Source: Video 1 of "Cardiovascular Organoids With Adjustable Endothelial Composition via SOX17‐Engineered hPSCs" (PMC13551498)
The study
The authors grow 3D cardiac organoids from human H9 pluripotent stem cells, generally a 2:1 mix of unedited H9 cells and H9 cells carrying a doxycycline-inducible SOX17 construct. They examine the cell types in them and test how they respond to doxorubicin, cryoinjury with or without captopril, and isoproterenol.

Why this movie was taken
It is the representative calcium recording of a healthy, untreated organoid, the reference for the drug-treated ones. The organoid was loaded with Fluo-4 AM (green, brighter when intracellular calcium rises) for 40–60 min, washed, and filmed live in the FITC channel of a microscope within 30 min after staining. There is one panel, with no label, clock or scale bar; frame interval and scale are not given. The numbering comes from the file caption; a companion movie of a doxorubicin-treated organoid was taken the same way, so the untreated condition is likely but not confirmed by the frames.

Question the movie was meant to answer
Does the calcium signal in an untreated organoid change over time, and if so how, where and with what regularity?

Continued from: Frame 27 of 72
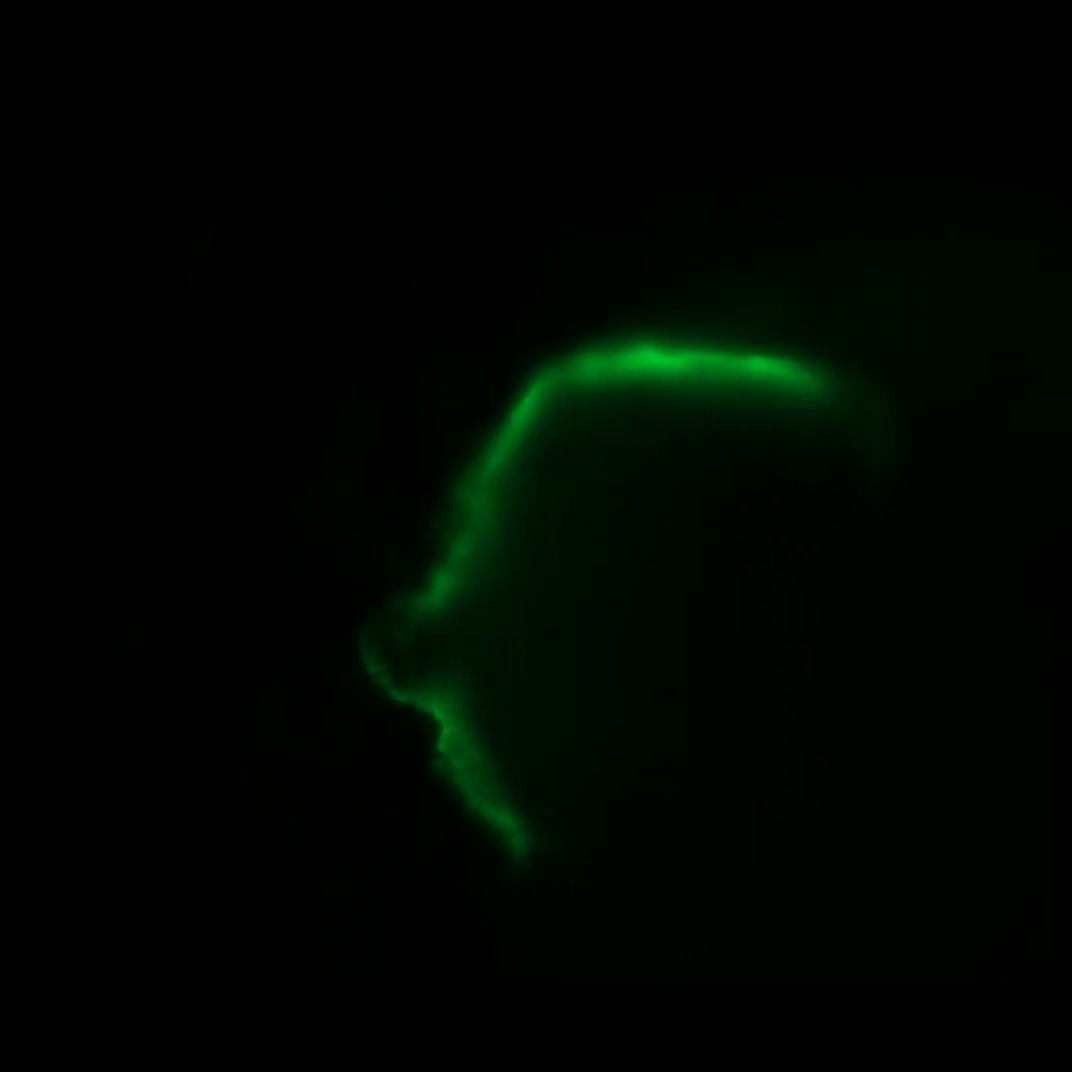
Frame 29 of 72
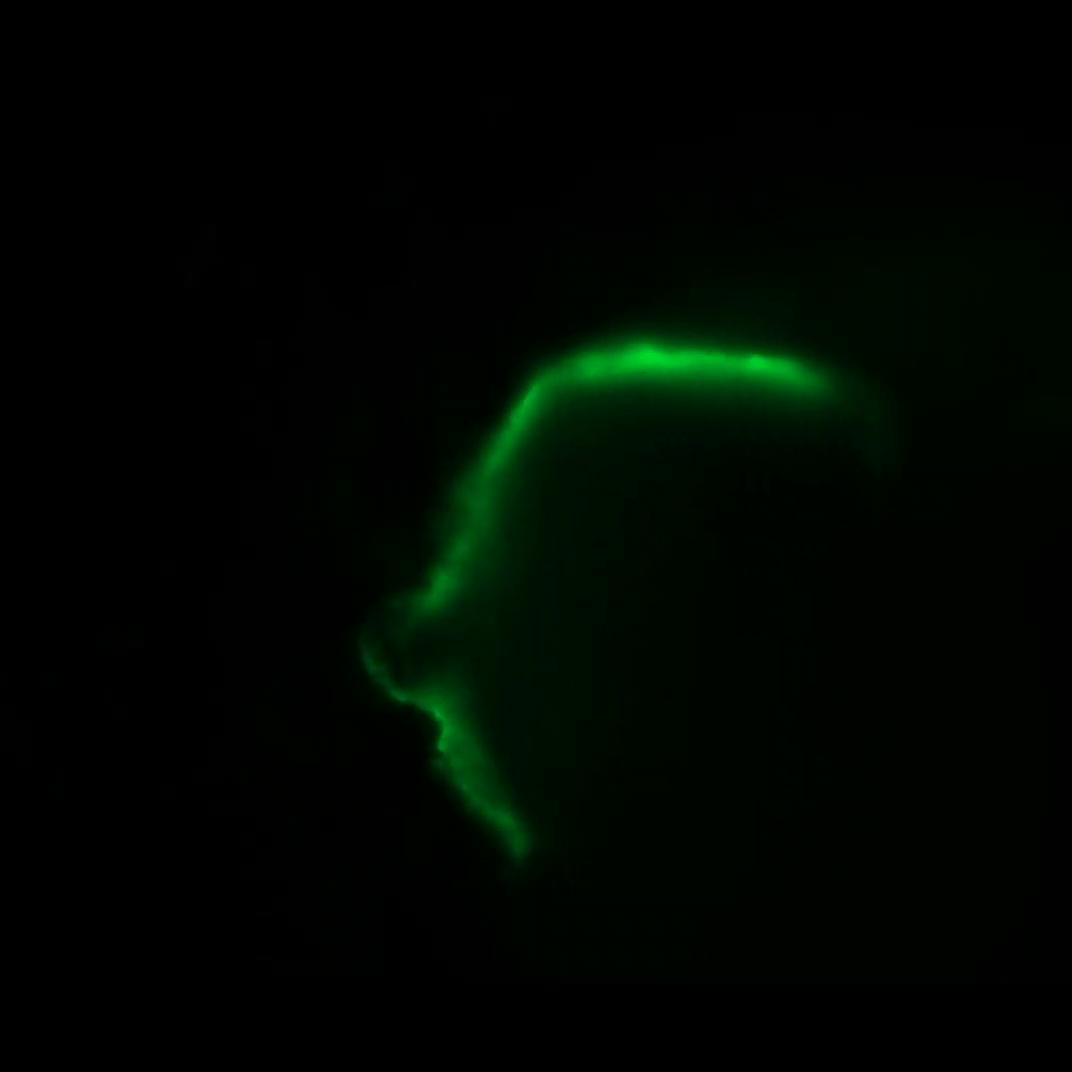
The organoid is still loading calcium into its cytosol, and this early beat is turning out to be a full one. Fluo-4 signal climbs through frames 28 and 29 along the arc and more modestly in the flank and the tissue below the indentation, so the rise has lasted at least four frames, much like the first complete upstroke. A 12-frame rhythm would have put a low near frames 29 to 30, yet the tissue is at or near a peak, which strengthens the case for irregular timing.

In cardiac muscle generally, a premature beat releases less because ryanodine receptors and stores have not fully recovered. Here mid-arc signal stands about 60% above the first peak, yet the gain since the shallow low is about the same as in the two earlier beats. The height therefore comes mainly from starting at raised calcium, and the added signal shows no clear loss of release. The part of the arc between the two patches and the shoulder toward the flank fill in as well, consistent with shared recruitment. The sharp indentation edge no longer lags: it has brightened by about two thirds since frame 22, more than the arc, so its cells, or tissue newly in focus there, are now contributing.

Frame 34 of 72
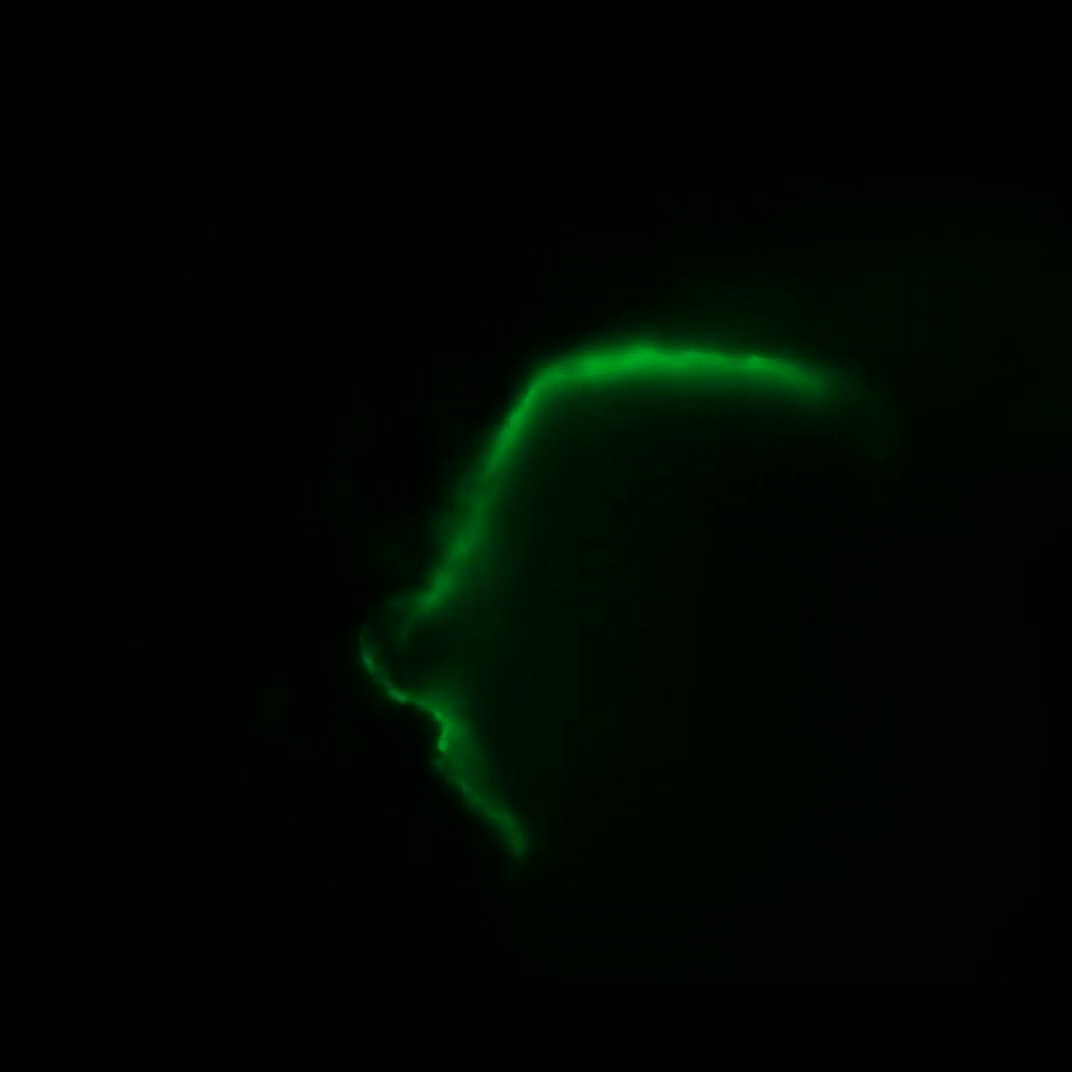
The organoid crests its early beat and turns to clearing calcium. Fluo-4 in the arc holds close to its maximum through frames 29 to 31, then falls with each frame to 34, so SERCA and the exchanger are probably now outpacing release. This rise took about six frames from its shallow low, longer than the two before it. The peaks so far fall near frames 9 to 10, 22 and 30, giving intervals of roughly 12 and 8 frames. Calcium cycling is therefore repeated but not evenly timed, at least as sampled here.

Recovery is graded along the rim. The middle and far end of the arc and the tissue below the indentation have lost about a quarter of their signal, the near patch, shoulder and flank only about a tenth to a sixth. The less recovered regions also peaked later, near frame 31, so much of the difference is probably delay. The sharp indentation edge does not decline at all and stands out more as the tissue behind it dims. Its signal therefore no longer follows the beat: either its cells hold calcium for longer, or slight movement has brought that edge into better focus. No trough has been reached yet.

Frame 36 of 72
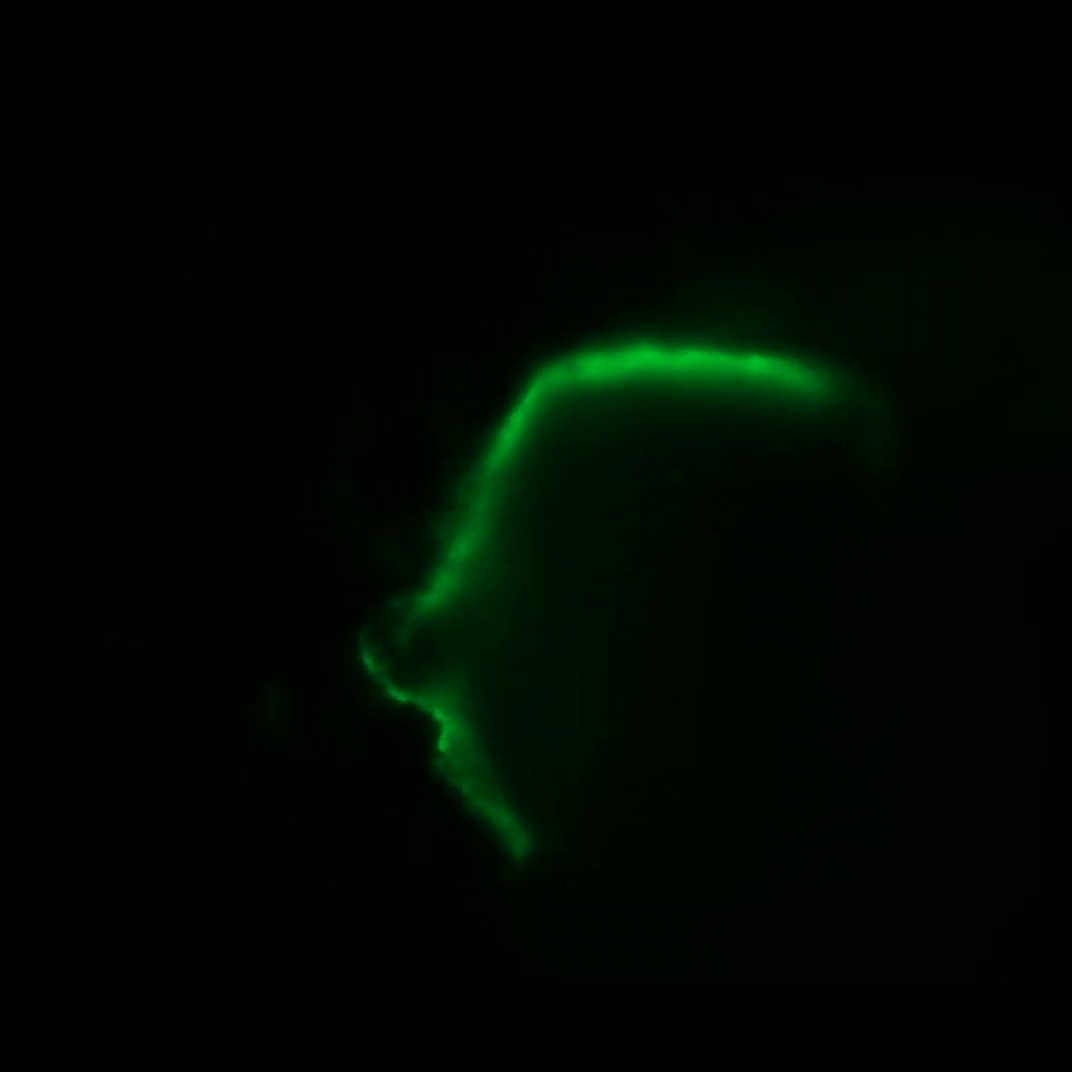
The organoid starts releasing calcium again after only a short recovery. Fluo-4 brightens sharply along the arc at frame 35, by about a tenth in the middle and a fifth at the far end, and gains less at frame 36; the flank and the tissue below the indentation rise too. Frame 34 was therefore the trough, which I did not recognise at the time. Successive lows now fall near frames 5 to 6, 17 to 18, 24 to 25 and 34, giving gaps of about 12, 7 and 10 frames. The tissue keeps cycling calcium, but at an uneven pace as sampled.

The fall before this rise lasted only about three frames, against seven or so after the first peak, so SERCA and the exchanger had not finished clearing when release resumed: mid-arc signal at this low is higher than at either of the first two peaks. The far end and the faint tissue beyond it join in, and the far end and the lower tip below the indentation again lead. The shoulder gains least, while the lower flank rises about as much as the middle of the arc.

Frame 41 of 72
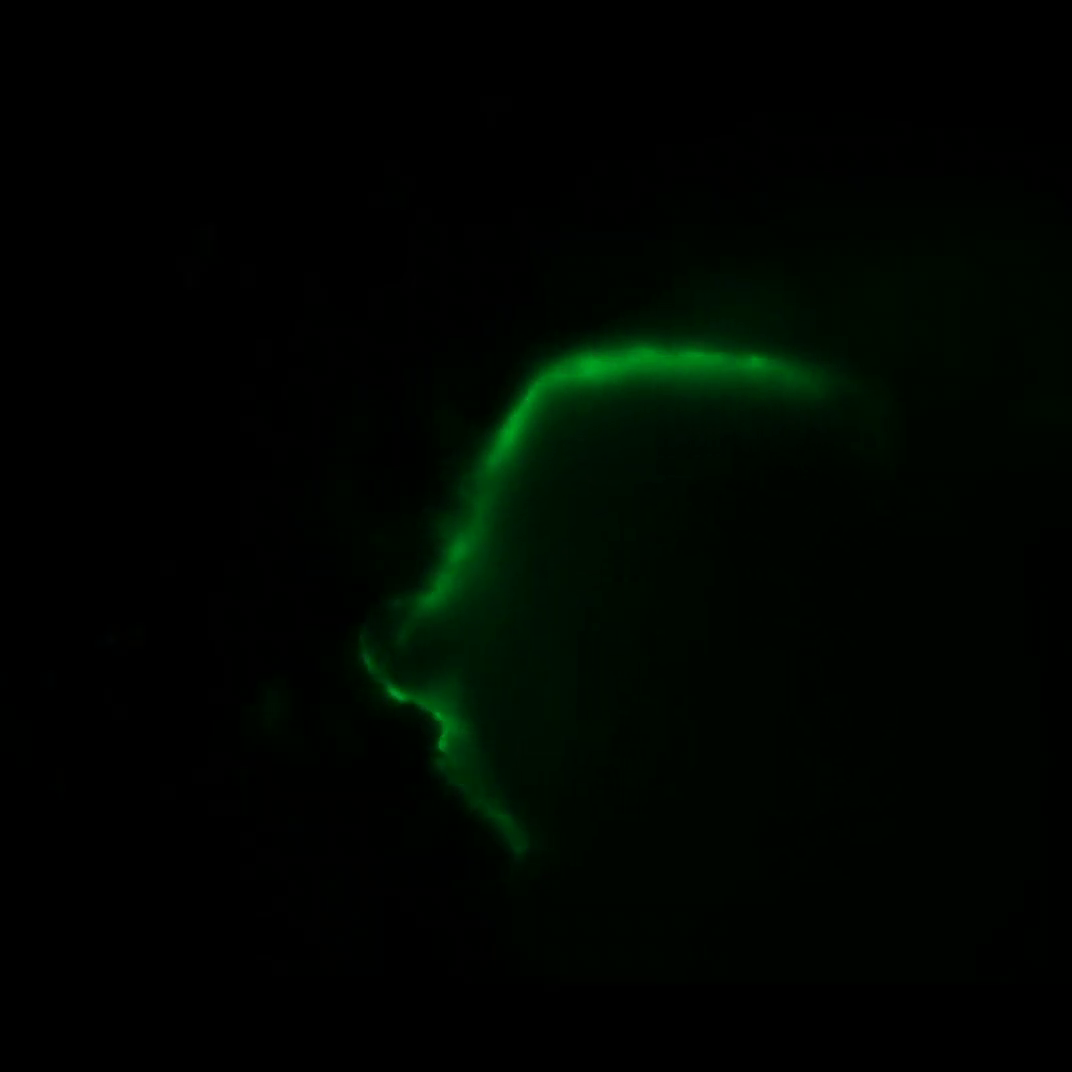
The organoid completes another calcium release and moves into clearance. Fluo-4 signal in the arc levels off near its maximum through frames 36 to 38, slips at frame 39 and falls clearly by frame 41, as SERCA and the exchanger probably overtake a waning release. Peaks now lie near frames 9 to 10, 22, 30 and 37 to 38. The last two intervals, both about 8 frames, are similar, so the tissue may be settling into a faster rhythm; two matching intervals are too few to establish it. This beat added far less signal in the mid arc than the earlier ones, about 40% of the first rise. That is what incompletely recovered ryanodine receptors or stores would give, although a dye nearing saturation would also compress it.

The far end falls first and by 41 has lost about two fifths of its signal, leaving the patches standing out, while the middle loses just over a quarter. The shoulder and flank are still at their maximum at frame 39 and have lost only about a sixth by 41, so they recover later. The sharp indentation edge is later still: it goes on brightening to frame 40 as the arc dims, to nearly three times its frame 22 level. That slow rise, out of step with the beats, could be sustained calcium in cells of that edge or the edge moving into focus. No new trough is evident yet.

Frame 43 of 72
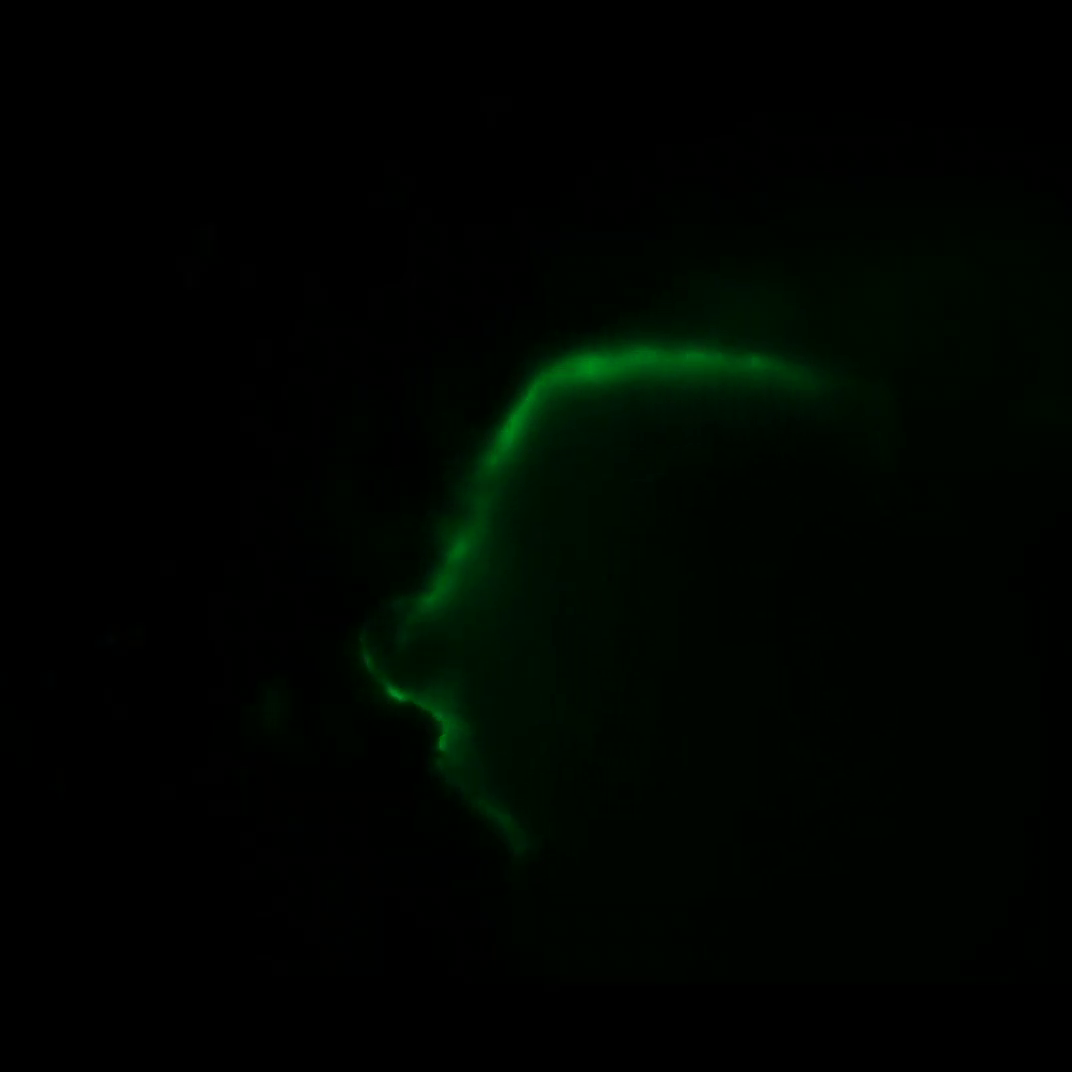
The organoid keeps clearing calcium, and this time no early beat has yet cut recovery short. Fluo-4 signal falls at frame 42 and again at 43 along the whole arc, most at the far end, which is still about a third brighter than at the low of frames 17 to 18. The decline from the frame 37 to 38 peak has now lasted about five frames, longer than the two recoveries before it. An 8-frame cycle would have put the trough near frame 42 with a new rise under way, so the faster rhythm I suggested is not holding.

The flank now dims at nearly the rate of the arc, losing about a quarter in two frames, as does the tissue below the indentation. Its small fall earlier in this recovery was therefore mainly a late start, not a small transient. The sharp indentation edge has turned down too, but it has lost least, in keeping with its late maximum.

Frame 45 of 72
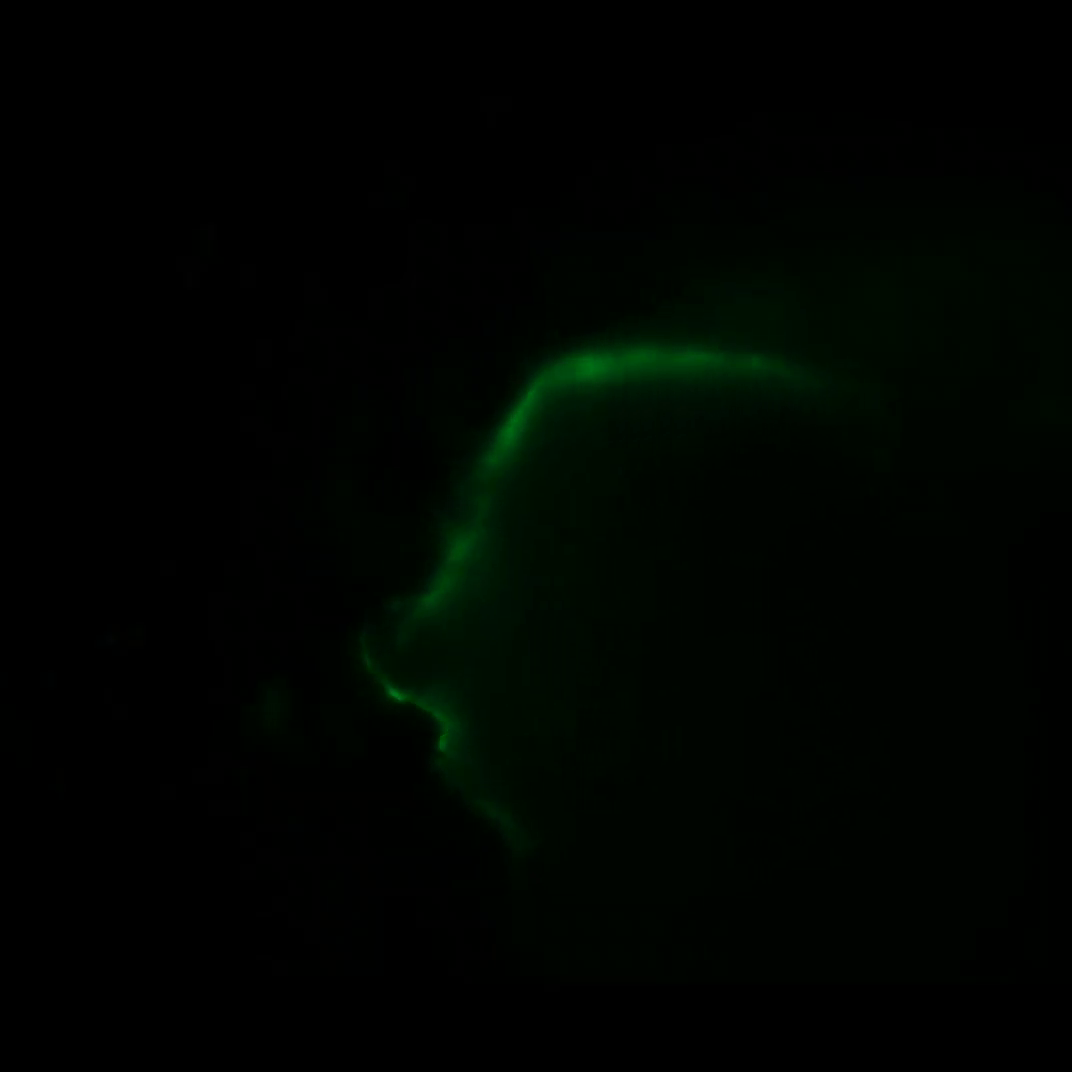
The organoid carries its recovery deeper, pumping calcium out of the cytosol with no new release yet. Fluo-4 signal drops at frame 44 and again at 45 along the arc and flank, and tissue below the indentation fades with them. The far end loses most and is now about as dim as at the low of frames 17 to 18.

This decline has now run about seven frames from the peak, close to the long first recovery. The shallow lows at frames 24 to 25 and 34 therefore probably reflect early re-firing, not a failing ability of SERCA and the exchanger to clear calcium. The gap since the last trough is already about 11 frames, so the organoid mixes short and long cycles instead of steadily accelerating.

The flank loses about a quarter of its signal in these two frames, the same fraction as the arc. This favours a delayed start of recovery there over slower clearance. The decline shows no clear levelling, so the trough may still lie ahead.

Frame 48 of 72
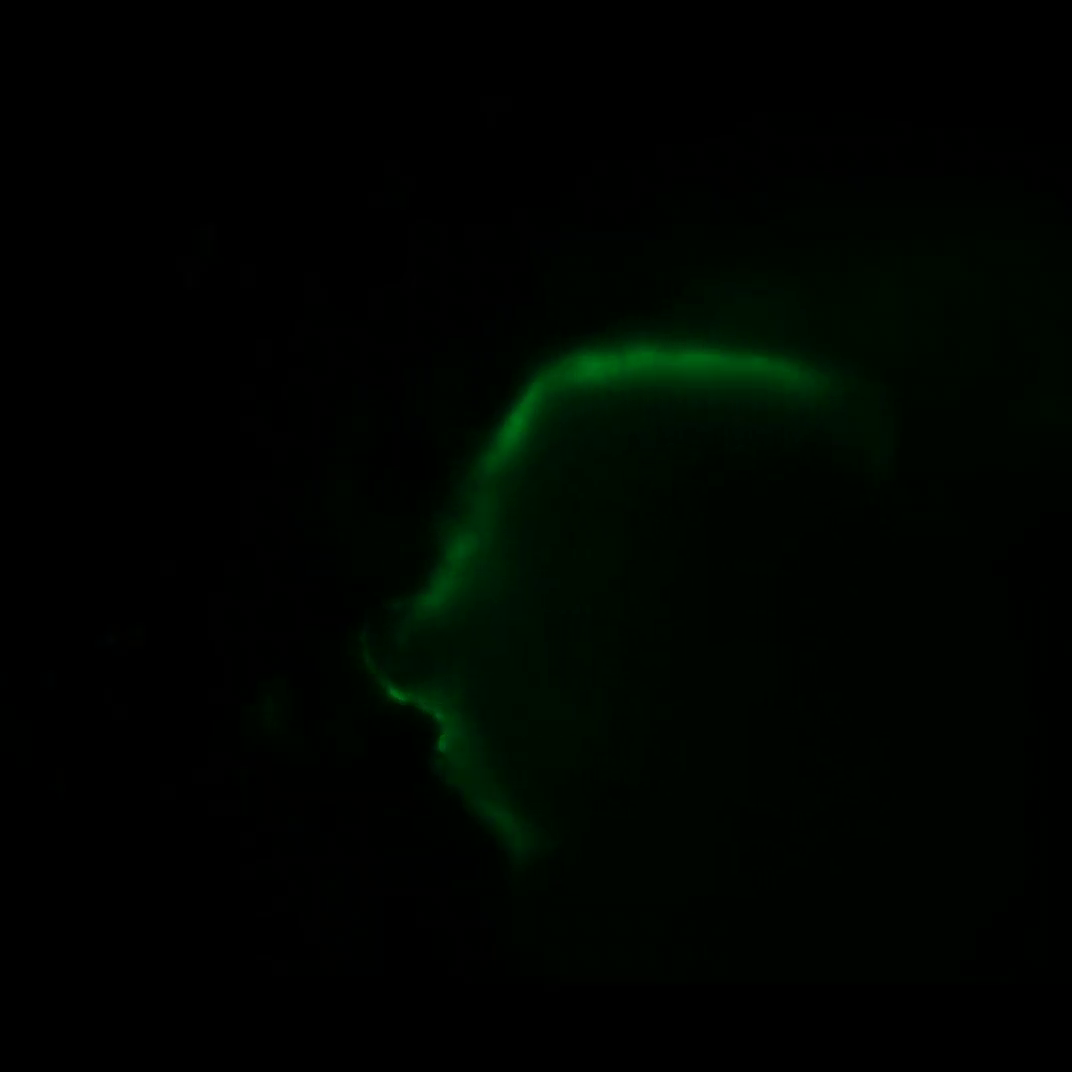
The organoid reaches the bottom of its long recovery and fires again. Fluo-4 signal slips further to a low at frame 46, turns upward at 47 and climbs strongly at 48 along the arc, more modestly in the flank and clearly in the tissue below the indentation. The cells had about eight frames to clear calcium after the last peak, so in the middle and far end of the arc this release starts close to the earlier deep lows. The near patch, shoulder and flank still sit about a quarter to a half above their frame 17 to 18 level, and the sharp indentation edge more than twice, so the rim has not fully unloaded.

Successive lows are now about 12, 7, 10 and 12 frames apart. The return of a 12-frame gap argues against a lasting change to a faster rhythm. The pacemaking probably varies from cycle to cycle, though uneven frame timing remains possible.

At frame 47 the far end gains visibly while the nearer patch barely changes. The far end is also ahead when each region is scaled to its own rise, by about half a frame over the near patch and shoulder, so a larger transient over a dim baseline does not explain it. Earlier activation or faster release there remains open.

